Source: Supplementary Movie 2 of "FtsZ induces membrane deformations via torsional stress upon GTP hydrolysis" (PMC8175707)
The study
The authors rebuild part of the bacterial division machinery without cells. They add purified E. coli FtsZ to giant unilamellar vesicles (GUVs) made of E. coli lipid extract, deflate the vesicles by slow evaporation, and use optical tweezers to pull membrane tubes, to ask how FtsZ filaments and their GTPase activity act on membranes.

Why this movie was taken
The text cites it for FtsZ-decorated, deflated GUVs of the kind used for tube pulling. It is not certain whether pulling itself is included. The protein is most likely FtsZ-YFP-mts, a fusion that binds membrane by itself, added from outside with GTP. Green should be FtsZ-YFP-mts and red the membrane lipid dye (ATTO655-DOPE). Imaging is spinning disk confocal, a single panel. GUVs are weakly attached to the glass, and those used for pulling are attached to a streptavidin-coated bead through biotinylated lipid. No clock or scale bar is visible in the frames supplied; frame interval not stated for this movie (tube experiments were imaged at 1 frame per s).

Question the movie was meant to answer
Where is FtsZ on the vesicle, and what do the protein and the membrane do over time?

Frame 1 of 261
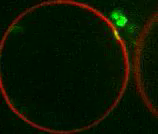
FtsZ is the tubulin-like GTPase that forms the division ring of E. coli. With GTP bound, it polymerises into filaments, and GTP hydrolysis keeps their subunits turning over. In cells, adaptor proteins hold FtsZ to the membrane; the fusion probably used here, FtsZ-YFP-mts, carries its own amphipathic membrane anchor. Its partner is a lipid bilayer that resists stretching but bends easily. Deflation gives the bilayer spare area, so forces from attached filaments could show up as a change of shape. Because the protein is added from outside, it would coat the convex face, the reverse of its position in a cell.

At the start the main vesicle is nearly bare and its bilayer is smooth and round, so any spare area is not yet expressed as visible deformation. FtsZ overlaps the membrane in one short stretch facing the neighbouring vesicle, with a fainter patch on the opposite flank. The patchiness suggests local assembly or local delivery rather than an even coat. Just outside the bilayer sits a much brighter cluster of two lobes, which could be aggregated FtsZ, protein-coated lipid debris or coated beads. No membrane tube is visible. The neighbour's broader, mixed signal hints at some FtsZ there, though defocus may contribute.

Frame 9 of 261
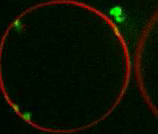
FtsZ now marks three sites on the main vesicle, and at two of them it reaches past the contour toward the lumen. On the flank away from the neighbour, one spot appears early and is later joined by a second a short way along the bilayer. The faint opposite-flank patch stays weak, then brightens late into a tuft pointing inward, with a trace of lipid dye at its tip. If the protein is outside, such inward signal could be small invaginations lined with FtsZ, formed as filaments bend membrane that has spare area. Patches on the curved surface just out of focus could look similar, so this is not settled.

The sudden appearances fit patches or buds drifting into the focal plane at least as well as new assembly. The stretch facing the neighbour persists but looks somewhat weaker. The bright cluster reorients without visibly deforming the bilayer, and the overall contour stays round, so any bending is local.

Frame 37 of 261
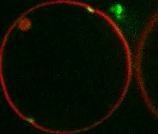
The main vesicle now has a rounded, lipid-rich body just inside its contour, where the FtsZ tuft with lipid at its tip had been. That weakens my alternative of an out-of-focus surface patch at this site. Its lipid rim briefly encloses a dimmer centre, so it is probably a hollow, membrane-bounded compartment, about a tenth of the vesicle's diameter. FtsZ first sits between the body and the parent bilayer, as expected for protein at the neck of an inward bud. The body then almost vanishes and returns without that bright cap, mostly carrying a diffuse mix of lipid and weaker FtsZ signal. It probably moves through the focal plane, so its changing size need not mean growth. FtsZ may have helped shape an invagination from spare membrane. However, charged vesicles without protein can also bud inward when deflated (PMC6081385), and an internal vesicle held near the wall would look similar; neither an open neck nor scission is resolved.

FtsZ elsewhere is patchy and fluctuates. A lower-flank patch flickers at nearly one place through much of the interval, whereas a neighbouring one briefly carries a lipid-rich inward bump and then goes. A new patch late on, near the outside cluster, coincides with a slight kink in the bilayer. Drifting patches and filament turnover could both contribute, while the overall contour stays round.

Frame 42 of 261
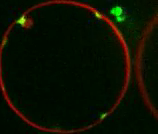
FtsZ is again concentrated at the junction between the inward body and the parent bilayer. It reappears as a faint mix with lipid, brightens over a couple of frames and then holds. Its loss earlier was therefore probably temporary, with the cap leaving the focal plane or its filaments turning over. The body's lipid rim again briefly surrounds a slightly dimmer centre, weakly supporting my reading of a hollow compartment. Externally added FtsZ gathered at a narrow inward neck would fit this arrangement, but FtsZ tethering an internal vesicle remains possible.

Other FtsZ patches rearrange. The one near the outside cluster slides along the bilayer toward the neighbouring vesicle, staying compact, as expected for a membrane-anchored assembly carried in a fluid bilayer. Another appears low on the neighbour-facing side, shifts along the contour and strengthens, while the lower-flank patch fades. Both shifts run the same way around the vesicle, so slight rotation or lipid flow could contribute alongside diffusion. The overall contour stays nearly round.

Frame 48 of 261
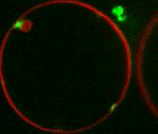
FtsZ stays concentrated between the inward body and the parent bilayer, and the two are now more clearly separated. The body grows more distinct and lipid-rich with little FtsZ over the rest of it, while the FtsZ cap shifts inward and, late on, is joined to the contour by a thin extension where the bilayer looks kinked. That fits FtsZ enriched at a narrow neck, with filaments perhaps stabilising its curvature, but FtsZ bridging a separate internal vesicle could look the same. The body's apparent enlargement may be movement into focus. Its interior now looks nearly uniformly labelled, so my reading of a hollow compartment is less secure.

The patch near the outside cluster and the one low on the neighbour-facing side slide toward each other, so whole-vesicle rotation, which I suggested earlier, cannot explain both. Lateral diffusion or local flow is likelier. The first then disappears abruptly, as does a flank patch that had approached the body, through disassembly or leaving the focal plane.

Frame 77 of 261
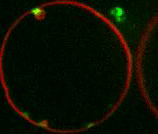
The FtsZ-capped inward body behaves as one mobile unit in the fluid bilayer: body and cap slide together along the contour toward the outside cluster, then slow to a near halt while the body swings around its FtsZ-marked junction. That persistent pairing shows a stable attachment and fits a bud on a flexible neck, though an FtsZ-tethered internal vesicle could also move this way. The body's lipid rim repeatedly encloses a dimmer centre, restoring my reading of a hollow compartment; its uniform look earlier was probably an off-centre optical section.

FtsZ patches also multiply along the lower membrane, from one to four or five, before weakening. Some begin as faint signal inside the contour, so many are probably drifting into focus rather than newly assembling. One becomes an inward tuft, slides along the lower membrane away from the neighbour, dims for two frames and then shows as a lipid-rich bump with FtsZ at its side. Its path is nearly continuous, so FtsZ probably marks one small mobile invagination here. A patch beside the outside cluster comes and goes, and the neighbour-facing patch climbs before fading. The parent vesicle stays round, so any bending remains local.

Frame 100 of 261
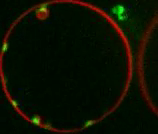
FtsZ remains confined to the junction between the inward body and the parent bilayer, while the body's lipid rim repeatedly encloses a dimmer centre, strengthening the hollow-compartment reading. The body swings slightly around this junction but travels little. The FtsZ forms a tapering bridge to the contour, with little over the rest of the body. Such lasting localisation suits filaments gathered at an inward neck, though a tethered internal vesicle is still possible; neither sustained growth nor scission is evident.

The lower bump persists and carries stronger FtsZ for much of the interval, supporting a second inward deformation, but it has not become a resolved bud. Elsewhere, patches fall to a single one and then rise to about six. One on the flank moves along the bilayer before vanishing; another soon appears farther along and holds. Drift through the focal plane probably explains much of this, with filament turnover possibly contributing. The neighbour-facing bilayer stays largely bare despite faint FtsZ signal outside, so FtsZ remains clustered rather than forming an even coat.

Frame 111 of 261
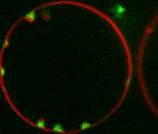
FtsZ and lipid now show the same arrangement at two lower sites, each with FtsZ at its base and lipid on its lumenal side, like the larger body with its cap. The earlier lower bump nearly fades and returns slightly nearer the bottom. The one farther up the flank is a newcomer that came in as lumenal haze shortly before, so it probably entered focus. A third FtsZ cluster, nearer the neighbour, is an inward-arched crescent. This supports several small FtsZ-associated invaginations, although tethered internal vesicles are not excluded. The spacing between the outer two shrinks late on, so these assemblies remain mobile in the fluid bilayer, through diffusion or local flow.

The larger body's cap fades, returns brightly and disappears again, leaving a body apparently apart from the contour that then dims. Beside it, a faint mixed signal becomes a bright FtsZ patch with a lipid-rich inward bump. This could be a second bud entering focus or the original junction swinging away from its body, so the stable pairing I described earlier is less certain; scission is not shown.

One lower-flank patch vanishes abruptly, while another nearly disappears and returns at the same place. Such recovery favours focal movement over complete disassembly there.

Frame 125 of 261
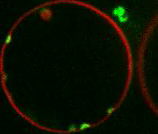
The inward body stays close to the parent bilayer after losing its strong FtsZ cap, so no dense FtsZ assembly in view is holding it there. The neighbouring FtsZ patch, with its lipid bump, disappears while the body stays in place and brightens, briefly with some FtsZ on its parent-facing side. The body then almost vanishes and returns rich in lipid, first with a small FtsZ patch beside it rather than on it. It is next nearly bare, then linked by mixed FtsZ-lipid signal toward the contour, and finally has only faint FtsZ on its outer side. A thin neck outside the focal plane could hold it, as could a weak tether; scission remains unproven.

Most flank and lower FtsZ patches fade together, and several return near their former sites. That suggests shared focal movement rather than repeated disassembly, though one lower patch outlasts the others, so patches also move individually. It repeatedly forms an inward-arched crescent, as FtsZ lining a small invagination might. Another patch appears toward the neighbour and persists. The parent contour stays round, so deformation remains local.

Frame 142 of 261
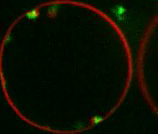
The inward body and the FtsZ patch beside it now look like separate membrane sites. The body regains an FtsZ cap on its parent-facing side, then loses it. Next to it, a faint mixed FtsZ-lipid bump strengthens into a bright patch with lipid on its lumenal side, where the parent bilayer looks slightly kinked. At the end the body carries a weaker cap of its own while that patch is still present, so of the two readings I offered earlier, a second bud now fits better than the original junction swinging away.

FtsZ also accompanies small inward bumps along the lower membrane. One slides toward the flank and then vanishes; another, nearer the neighbour, gains a lumenal lipid bump. A flank patch slides away from the body before fading, while others come and go. Lateral motion in the fluid bilayer plus focal drift probably explains most of this, with turnover unresolved. The vesicle stays round, without visible scission.

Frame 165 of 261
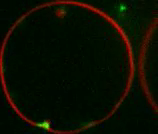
FtsZ now sits at a sharp local distortion of the bilayer. On the lower membrane, away from the neighbour, a dense FtsZ wedge points inward with a lipid-rich tip, and the contour looks stepped across it. It is a newcomer: an older FtsZ-backed bump with lumenal lipid persists nearby for much of the interval and fades as faint mixed signal beside it sharpens into the wedge. A second, gently inward-bent stretch nearer the neighbour carries only faint FtsZ. This fits filaments bending membrane that has spare area, although their force is not measured and the rest of the contour stays round.

The brightest patch on the lower neighbour-facing side slides steadily away from the neighbour while keeping its lipid bump, so FtsZ and deformation travel together in the fluid bilayer. A second patch then emerges beside it, but both are gone by the end; loss of focus or disassembly is possible, and fusion is not shown.

The bright patch beside the inward body shifts toward the body's former position, then vanishes. Meanwhile a flank patch climbs toward the body, brightens into an inward crescent and holds before fading. The body itself dims, moves toward the outside cluster, returns lipid-rich and swings back with only weak FtsZ on changing sides. This suggests a loose attachment; scission remains unproven.

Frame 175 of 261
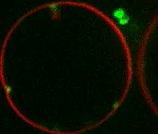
The sharp membrane wedge relaxes together with its FtsZ. It first dims while its lipid-rich tip remains, then flattens to a faint FtsZ streak along the bilayer, and by the end the contour there is smooth. The gentle inward bend nearer the neighbour also straightens. This reversibility fits a bilayer springing back once filaments disassemble or disperse, but the wedge may simply have moved out of the focal plane. The outside cluster regains both lobes over the same period, so some focal movement is likely.

The inward body nearly vanishes, then returns with FtsZ between it and the parent bilayer, forming a short bridge to the contour. That favours a lasting attachment, such as an FtsZ-decorated neck, over the looseness I suggested earlier, though a tethered internal vesicle remains possible.

Elsewhere, a flank patch brightens and vanishes, and another appears lower down. A small patch also appears on the lower neighbour-facing side, so FtsZ remains clustered and mobile.

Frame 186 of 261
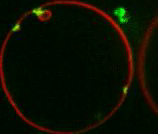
The inward body is now shown most clearly to be a small membrane-bounded compartment: its lipid rim closes around a dark lumen, with FtsZ only on the side facing the parent bilayer. After both dim briefly, FtsZ returns as a branched bridge to the contour. Body and bridge then slide steadily along the bilayer away from the outside cluster, while the body swings from beneath the bridge to beside it. This again fits a mobile bud on a flexible, FtsZ-decorated neck, but FtsZ tethering a separate vesicle is not excluded.

A new FtsZ patch brightens and persists on the flank ahead. By the end the bilayer is indented at both sites and bows outward between them, as local filament-driven bending would predict.

The lower-flank patch vanishes. On the neighbour-facing side, one patch slides lower and fades, while another appears higher and shifts upward. Their opposite directions argue for diffusion or local flow, rather than whole-vesicle rotation.

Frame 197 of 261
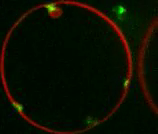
The bilayer flattens again on the upper flank as FtsZ is lost from it. The patch there dims gradually while the kink persists, then disappears abruptly, leaving a smooth contour. Elastic recoil after filament disassembly or dispersal would look like this, but so would the whole indentation leaving the focal plane.

FtsZ appears on the previously bare lower flank, brightens quickly, slides slightly lower and holds. The contour steps inward across it, again pairing FtsZ with local deformation; arrival in focus remains as plausible as new assembly.

The inward body keeps its FtsZ bridge but reverses its slide, drifting back toward the outside cluster. It swings from the cluster side of the bridge to beneath it, where FtsZ narrows to a short neck-like link and weakens, then back to the same side as the bridge strengthens. Its dark lumen fills in late, probably through an off-centre section. This pivoting to and fro supports a flexible attachment, without proving a continuous neck. Lower down, faint lumenal FtsZ flickers beside the contour, while the neighbour-facing patch persists.

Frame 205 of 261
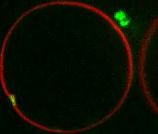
The vesicle loses nearly all its visible FtsZ and the inward body, and its bilayer returns to a smooth contour almost everywhere. Body and FtsZ bridge first slide together away from the outside cluster, then dim together and disappear, consistent with one attached unit leaving the focal plane. The outside cluster regains both lobes meanwhile, supporting a shared focal shift over widespread disassembly; scission is not shown.

The faint lumenal FtsZ low on the vesicle condenses onto the contour, becomes a bright inward-arched crescent, then vanishes abruptly, leaving smooth bilayer. Filaments dispersing and the membrane springing back could produce this, but so could an indentation passing through focus. The neighbour-facing patch fades more gradually.

Only the lower-flank patch lasts. It reverses its earlier slide and creeps up the flank, dims once and recovers, and the contour still steps across it. FtsZ and local deformation therefore travel together again, which supports filaments holding the bend, without showing that they create it.

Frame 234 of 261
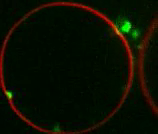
FtsZ reappears at several sites after the vesicle was nearly bare, as expected if most assemblies had only left the focal plane. A bright patch appears low on the flank and is quickly gone, while fainter FtsZ appears briefly elsewhere. The lower-flank patch brightens, and in one frame its FtsZ almost drops out while a sharp lipid-rich inward cusp remains, then returns. Losing FtsZ from view therefore need not flatten the bilayer at once. The patch slides slightly lower and fades. FtsZ later flares briefly near that place, while a separate patch just above it appears in the same frame, brightens and holds where the contour steps. Two distinct assemblies can thus occupy this stretch, each with a local bend.

A flat, faint FtsZ patch at the bottom of the vesicle shows little or no bend. It shifts toward the neighbour and back, and a tuft pointing into the lumen then appears nearby. Attached FtsZ therefore need not strongly deform the bilayer.

Beside the outside cluster, mixed FtsZ-lipid signal strengthens gradually along a slightly kinked bilayer, with late lumenal haze that may be the inward body returning. The cluster contains at least three lobes rather than the two I described: one dims while another sharpens toward the neighbour, through tilting or focal shift. Protein transfer from it to the bilayer is possible but not shown.

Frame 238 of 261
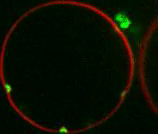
FtsZ again gathers where the bilayer bends inward, now at three sites. The faint tuft at the bottom of the vesicle brightens within one frame and shifts slightly toward the neighbour. It then settles on the contour as a compact, inward-arched crescent, as expected for external FtsZ lining a shallow invagination. The tuft I saw earlier was therefore probably this indentation seen partly out of focus, although filament assembly could also have brightened it.

The lower-flank patch dims, then recovers and moves up the flank in the last two frames, still where the contour steps. Low on the neighbour-facing side, a mixed FtsZ-lipid patch emerges late at a small inward kink. Whether FtsZ makes these bends or collects at them is unresolved.

Beside the outside cluster, the lumenal haze fades, so the inward body's return is not supported. The cluster's neighbour-side lobe dims as its opposite lobe sharpens, favouring tilting or focal movement over protein loss.

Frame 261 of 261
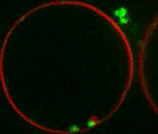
A second FtsZ-marked inward body comes into view low on the vesicle, repeating the arrangement of the first. It starts as faint lumenal haze, then resolves into a lipid-rich bump with FtsZ between it and the parent bilayer. FtsZ brightens there as the pair moves first away from the neighbour and then toward it, and the lipid swings from one side of its FtsZ to the other. That fits a bud on a flexible, FtsZ-decorated neck entering focus, though a tethered internal vesicle remains possible. Meanwhile a lipid-rich body with little FtsZ returns for a few frames on the upper flank, close to where the first was lost. It shares frames with the lower body, so they are two separate structures, and the upper one is probably the first.

The lower-flank patch holds high on the flank and fades there. A different patch emerges below it, overlaps it in time, then slides steadily down the flank with its own membrane step before disappearing late; the contour there ends smooth. The bottom patch holds, then shifts toward the neighbour. FtsZ beside the outside cluster is lost as the cluster moves away, so contact or shared focal movement may explain that signal.

Throughout, FtsZ stays in mobile clusters at local inward bends, while the vesicle remains round, without visible scission or tube pulling.

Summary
FtsZ polymerises with GTP, and its membrane anchor lets filaments exert force on a fluid, easily bent bilayer. Deflation supplies the spare area needed for local bending. The frame interval is unknown, so times are frame numbers. At frame 1 the vesicle is round and nearly bare, with a few FtsZ patches. From about frame 10 a lipid-rich body, about a tenth of the vesicle's diameter, lies just inside the bilayer, often with FtsZ between the two. Body and FtsZ then move along the bilayer, with the body swinging around their junction. Other FtsZ clusters accompany small inward bends or bumps (frames 77–161). A sharp wedge at frame 165 flattens by frame 175 as its FtsZ fades. By frame 205 most FtsZ and the body are out of view; sites reappear, and late on a smaller FtsZ–lipid pair lies low on the vesicle while a body like the first briefly returns to its old area (frames 254–258), so there are at least two. Focal movement probably explains many appearances and losses. The parent vesicle stays round.

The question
The movie answers this partly. It shows clearly that FtsZ forms discrete, mobile clusters at the bilayer, not an even coat. These clusters sit where the membrane bends inward: over the whole movie, more than half of the contour under bright FtsZ is displaced inward by over about 2% of the vesicle radius, against about 0.1% of the bare contour, and almost none is displaced outward. Fainter FtsZ goes with shallower bends, as in the flat patch at frames 215–230. Over time clusters slide, fade and reappear, and local deformations often move or flatten with them (165–175, 242–261). FtsZ added outside and drawn into invaginations fits best. In other vesicle work this C-terminally anchored fusion bends membrane inward when GTP is present (PMC5979038). But background signal is the same inside and outside, so the movie itself does not show which face the protein is on. Internal vesicles tethered by FtsZ remain possible, and protein-free charged vesicles can also bud inward on deflation (PMC6081385). The movie does not show whether FtsZ causes the bends, or any role of GTP hydrolysis. No tube pulling or scission is seen.

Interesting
First, FtsZ stays mainly at the junction with the inward body, with little on the body itself (frames 48, 186, 197). Filaments may prefer or stabilise neck curvature. The localisation is fairly certain while the junction is in view; a continuous neck is not. Fast z-stacks, and bleaching the body's lipid dye to test for recovery from the parent bilayer, would separate a bud from a tethered vesicle.

Second, the wedge flattens as its FtsZ fades (165–175), suggesting elastic recoil after filament loss. Confidence is low because focus may have shifted, and at frame 213 a sharp inward cusp remains while its FtsZ almost drops out for one frame. Volume imaging during GTP depletion, compared with a GTPase-deficient mutant, which still forms rings on flat membranes (PMC5979038), would test this.

Third, FtsZ patches stay compact while sliding, sometimes in opposite directions (frames 48, 186), and two can share a short stretch while moving independently (242–250). They may be cohesive filament bundles or small rings carried by diffusion or local flow. Motion is fairly certain, the mechanism is not. Tracking patches in three dimensions alongside sparse lipid tracers, plus photobleaching FtsZ, would distinguish transport from subunit exchange.

